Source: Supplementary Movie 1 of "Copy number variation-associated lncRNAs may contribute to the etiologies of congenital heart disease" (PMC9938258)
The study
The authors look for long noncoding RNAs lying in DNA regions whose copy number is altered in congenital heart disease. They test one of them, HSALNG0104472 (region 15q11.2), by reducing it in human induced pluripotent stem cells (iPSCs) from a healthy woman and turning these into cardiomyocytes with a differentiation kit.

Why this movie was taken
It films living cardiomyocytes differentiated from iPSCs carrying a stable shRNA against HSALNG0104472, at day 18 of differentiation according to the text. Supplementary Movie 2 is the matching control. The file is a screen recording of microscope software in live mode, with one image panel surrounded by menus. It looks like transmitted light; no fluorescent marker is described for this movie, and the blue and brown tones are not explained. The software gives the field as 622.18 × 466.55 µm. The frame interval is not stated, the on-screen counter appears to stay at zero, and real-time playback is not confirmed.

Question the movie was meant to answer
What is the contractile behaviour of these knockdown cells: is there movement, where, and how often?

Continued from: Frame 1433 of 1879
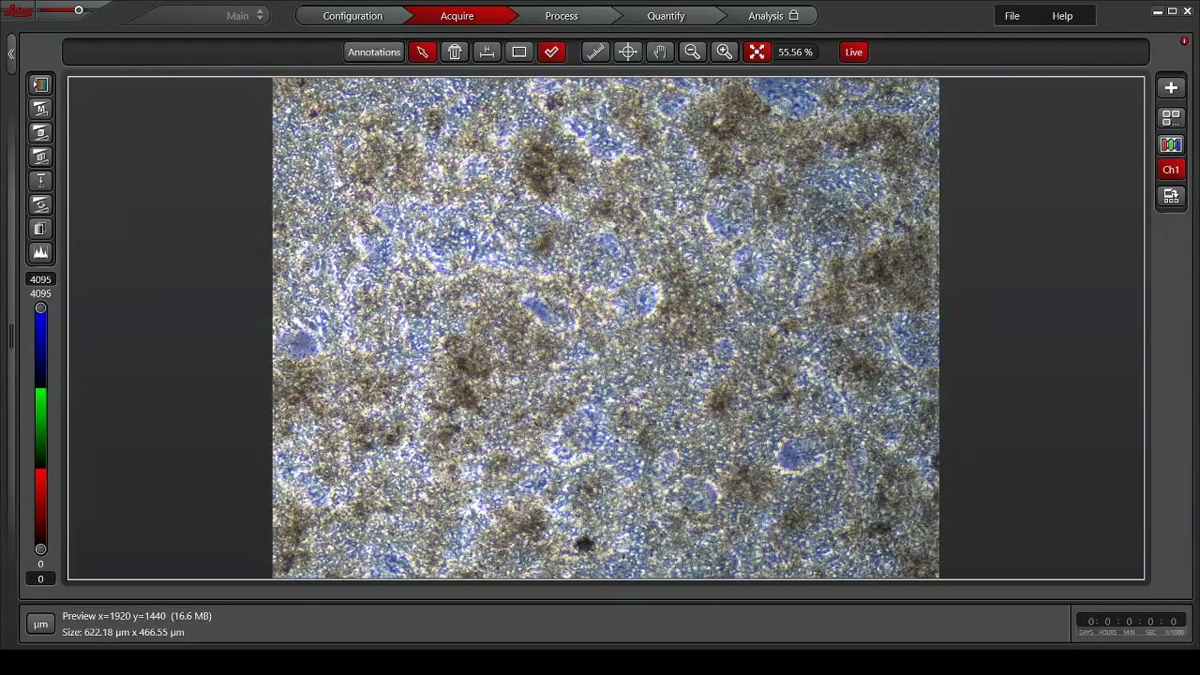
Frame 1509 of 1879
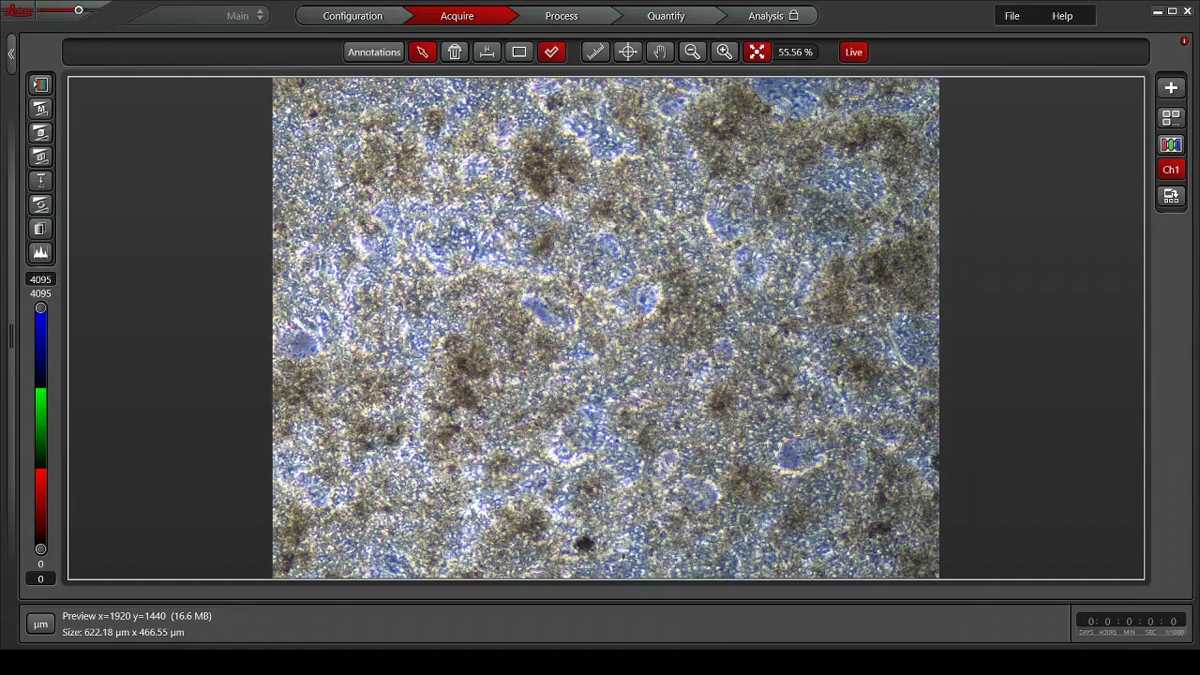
The knockdown cells complete another beat. The layer finishes relaxing, then the patch beyond the round gap shortens from about frame 1441 and the patch beside the clump from about frame 1457. The clump patch is fully shortened by frame 1469, holds until about frame 1485 and is long again by frame 1509. It darkens as it shrinks and lightens as it spreads, and the clump and thin-spot rim are drawn in and released with it.

The beat is patchy. Area loss is concentrated in a few groups tens of micrometres across, with the strongest in these two, while the layer between them is mostly displaced. In other iPSC cultures with few cardiomyocytes, beating islands tug on passive neighbours; this field may resemble that, although weakly contracting cells between the islands are equally possible.

The field covers only about 0.3 square millimetres, so it may not represent the dish.

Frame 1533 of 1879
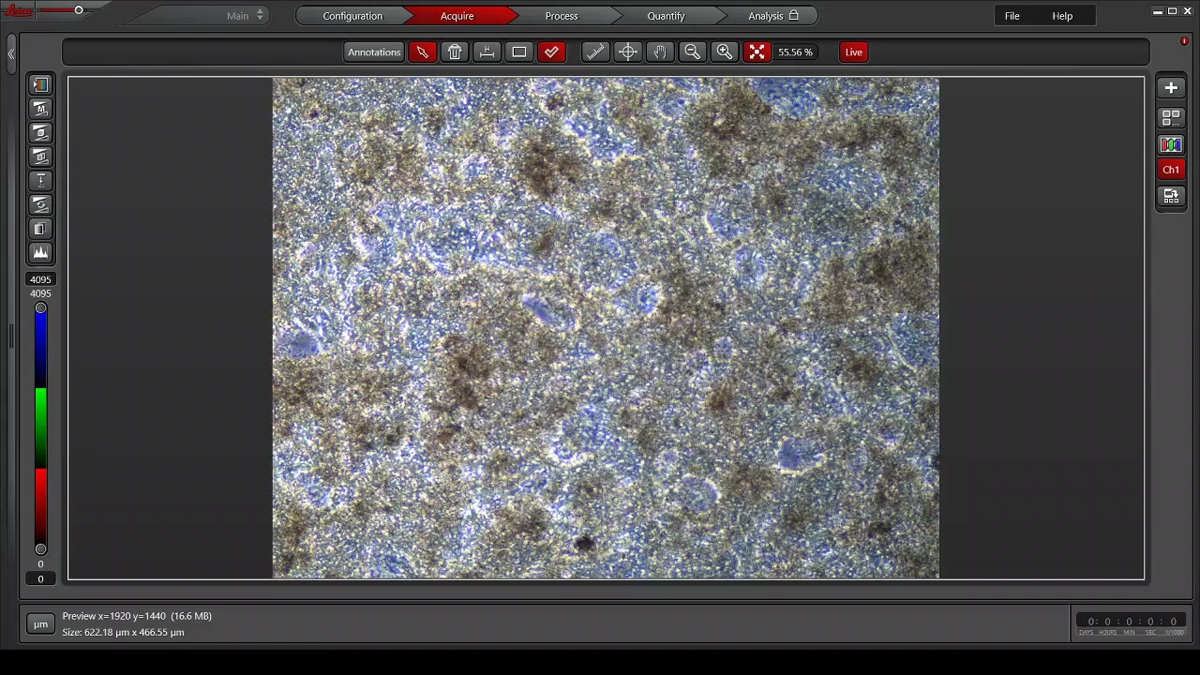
A new beat begins beyond the round gap. That patch is at full length until about frame 1517, then loses about 8% of its area by frame 1533, and the rim of the round gap shifts by almost 1 µm. The patch beside the central clump is still long for most of this time and only starts to shorten in the last frames, with the clump and thin-spot rim both carried the same way first, toward the leading patch. The leading cells therefore tow the trailing ones before those contract themselves.

The stretch lasts 24 frames, about 0.8 seconds at an unconfirmed 30 frames per second, and the active shortening about half a second.

Stretch can itself influence excitation in cardiac cells, so towing might help trigger the second group, but an electrical signal arriving late through sparse connections is at least as likely, and only voltage or calcium imaging would tell.

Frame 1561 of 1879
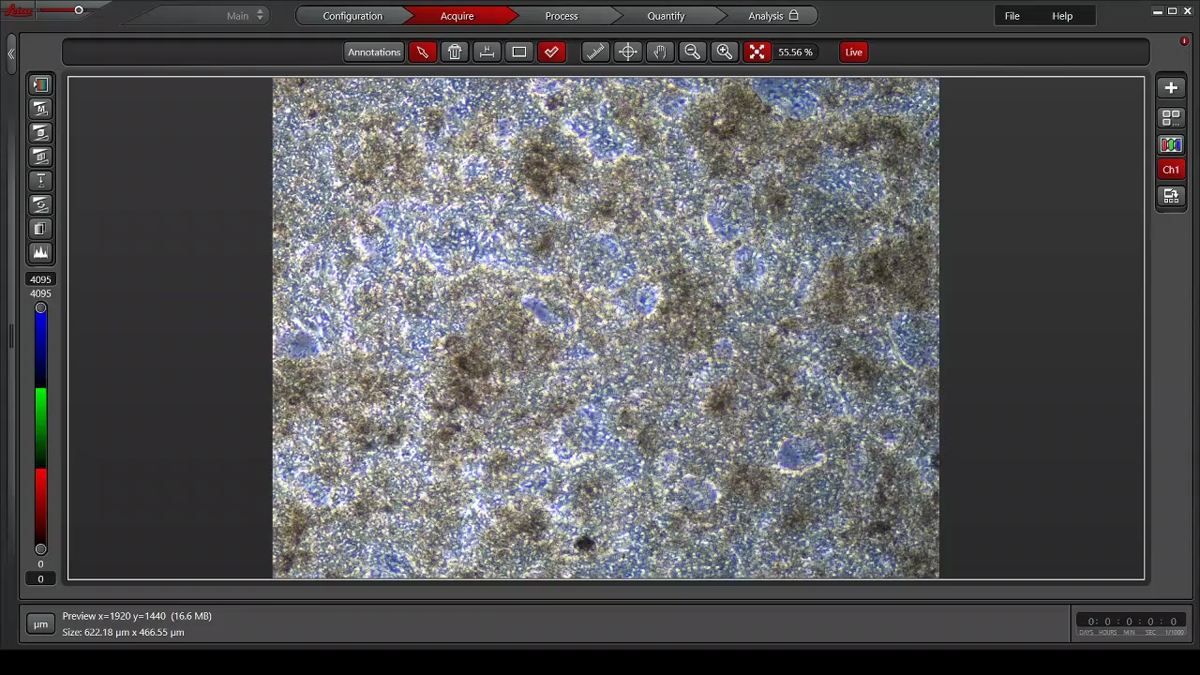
The patch between the central clump and the elongated thin spot contracts. It loses nearly 5% of its area from frame 1533 to 1549, which completes the shortening that had just begun, and remains short to frame 1561. Its mottling merges into a darker, rounded mass as its cells crowd together and probably thicken. The thin spot's near rim is pulled about 1.3 µm toward it and the clump about 0.6 µm from the other side, which a focus or compression change would not do.

The patch beyond the round gap is doing the opposite: it is shortest at the start, eases slowly at first, and lengthens more quickly by frame 1561. So one group relaxes while the other holds its contraction.

At an unconfirmed 30 frames per second, the clump patch has been short for about half a second. It begins to slacken slightly by the last frames, and full relaxation is not reached within this stretch.

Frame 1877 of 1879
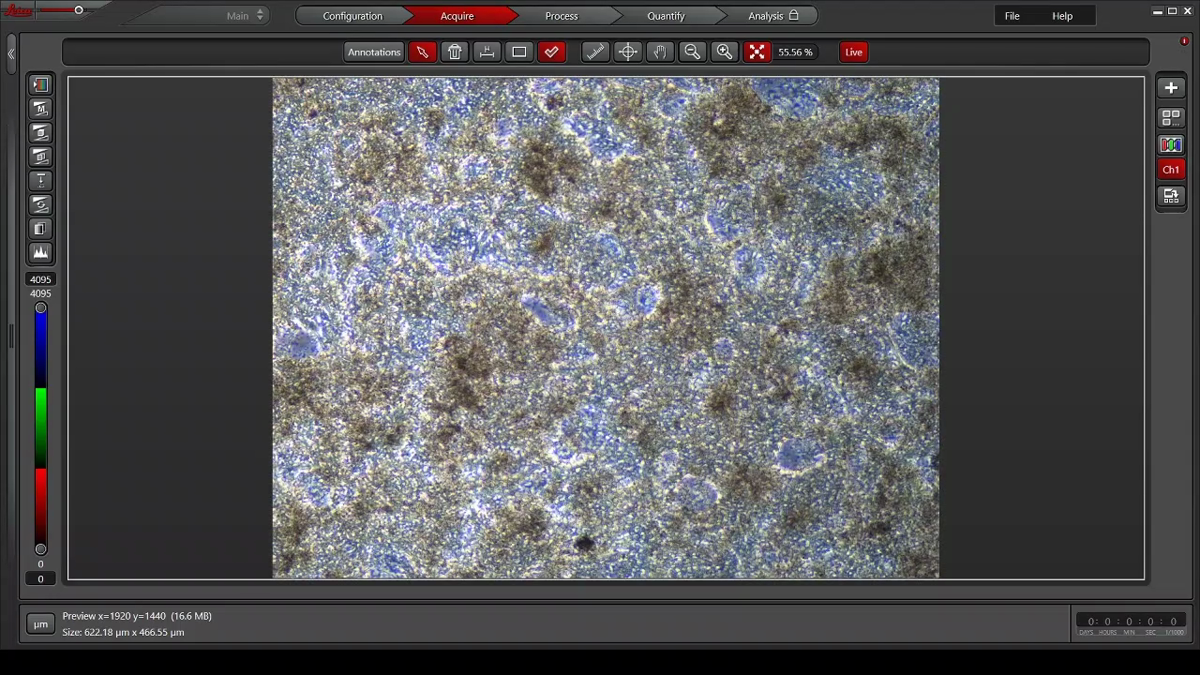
The knockdown layer ends the movie still beating at the rhythm it began with. Between frames 1561 and 1877 the patch beside the clump relaxes and then contracts four more times. In the last 76 frames it shortens from about frame 1833 to 1849, holds, and is partway through relaxing at frame 1877, which is why it looks paler and more mottled than at frame 1561.

Each of the two strongest patches has now contracted 25 times, about 75.5 frames apart, with little change in strength. At an unconfirmed 30 frames per second that is about 24 beats per minute over roughly a minute. Knockdown has therefore not abolished pacemaking, excitation–contraction coupling or working sarcomeres in this field.

The beat is slow and shallow, and weakest in the hazy area near one corner, which barely moves. The knockdown may have lowered rate or force by changing cardiac commitment, calcium handling or sarcomere assembly, but linking either to the lncRNA depends on matched controls and molecular measurements.

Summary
In iPSC-cardiomyocytes generally, spontaneous depolarisation admits calcium, sarcomeres shorten, calcium removal relaxes them, and gap junctions spread excitation. Here the knockdown cells beat throughout the movie. Each of the two strongest patches contracts 25 times at an almost constant interval of about 75.5 frames, varying by about one frame. The movement is small, typically 0.8 µm from end to end and at most about 2 µm. It converges on patches that lose about 6 to 8% of their area, pulling in the clump and gap rims, then letting them go. Neighbouring regions move in different directions and a hazy corner stays nearly still, so stage movement, focus or video encoding does not explain it. Shortening takes about 12 to 16 frames and relaxation takes two to three times as long, as expected of cardiac muscle.

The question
There is movement, nearly everywhere in the field but uneven. Area loss is strongest in the patch between the central clump and the elongated thin spot, and in another beyond the small round gap, which leads by about 14 frames. The rate is about 24 beats per minute if playback is 30 frames per second and real-time, which is unconfirmed. The matching control beats about every 32.5 frames, roughly 55 per minute on the same assumption, and its cells move several times farther, typically about 7 µm against 0.8 µm, although its bare area stays still. So the knockdown field beats at a bit under half the control's rate and much more weakly. One field of each, with different cell density and unknown temperature, does not prove that the lncRNA is the cause.

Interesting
First, each patch stays more than half shortened for about half of every cycle, around 1.3 seconds at 30 frames per second. Prolonged calcium transients, slow relaxation or cooling could explain this; cooling slows beating in other iPSC-cardiomyocytes (PMC10098744). Confidence in the timing is moderate, in any cause low. Calcium imaging at 37 °C in both cultures would test it.

Second, contraction is staggered. The two strongest patches lie about 190 µm apart, so the 14-frame lag corresponds to about 0.4 mm per second, over a hundred times slower than the 9 to 11 cm/s reported for healthy iPSC-cardiomyocyte sheets (PMC7844414). Sparse coupling, separate but entrained pacemakers or mechanical delay could cause it. Motion in the control is also staggered across its field, so this need not come from the knockdown. Confidence in the lag is high, in its cause low. Voltage mapping, then blocking gap junctions, would test it.

Third, the rhythm and strength hardly change over 25 beats while the movement stays small. The pacemaker therefore looks stable, and weakness may lie downstream: fewer cardiomyocytes, poorer sarcomeres or less calcium release. Confidence is low to moderate. Cardiac troponin counts, sarcomeric α-actinin staining and traction force microscopy in both cultures would separate these.

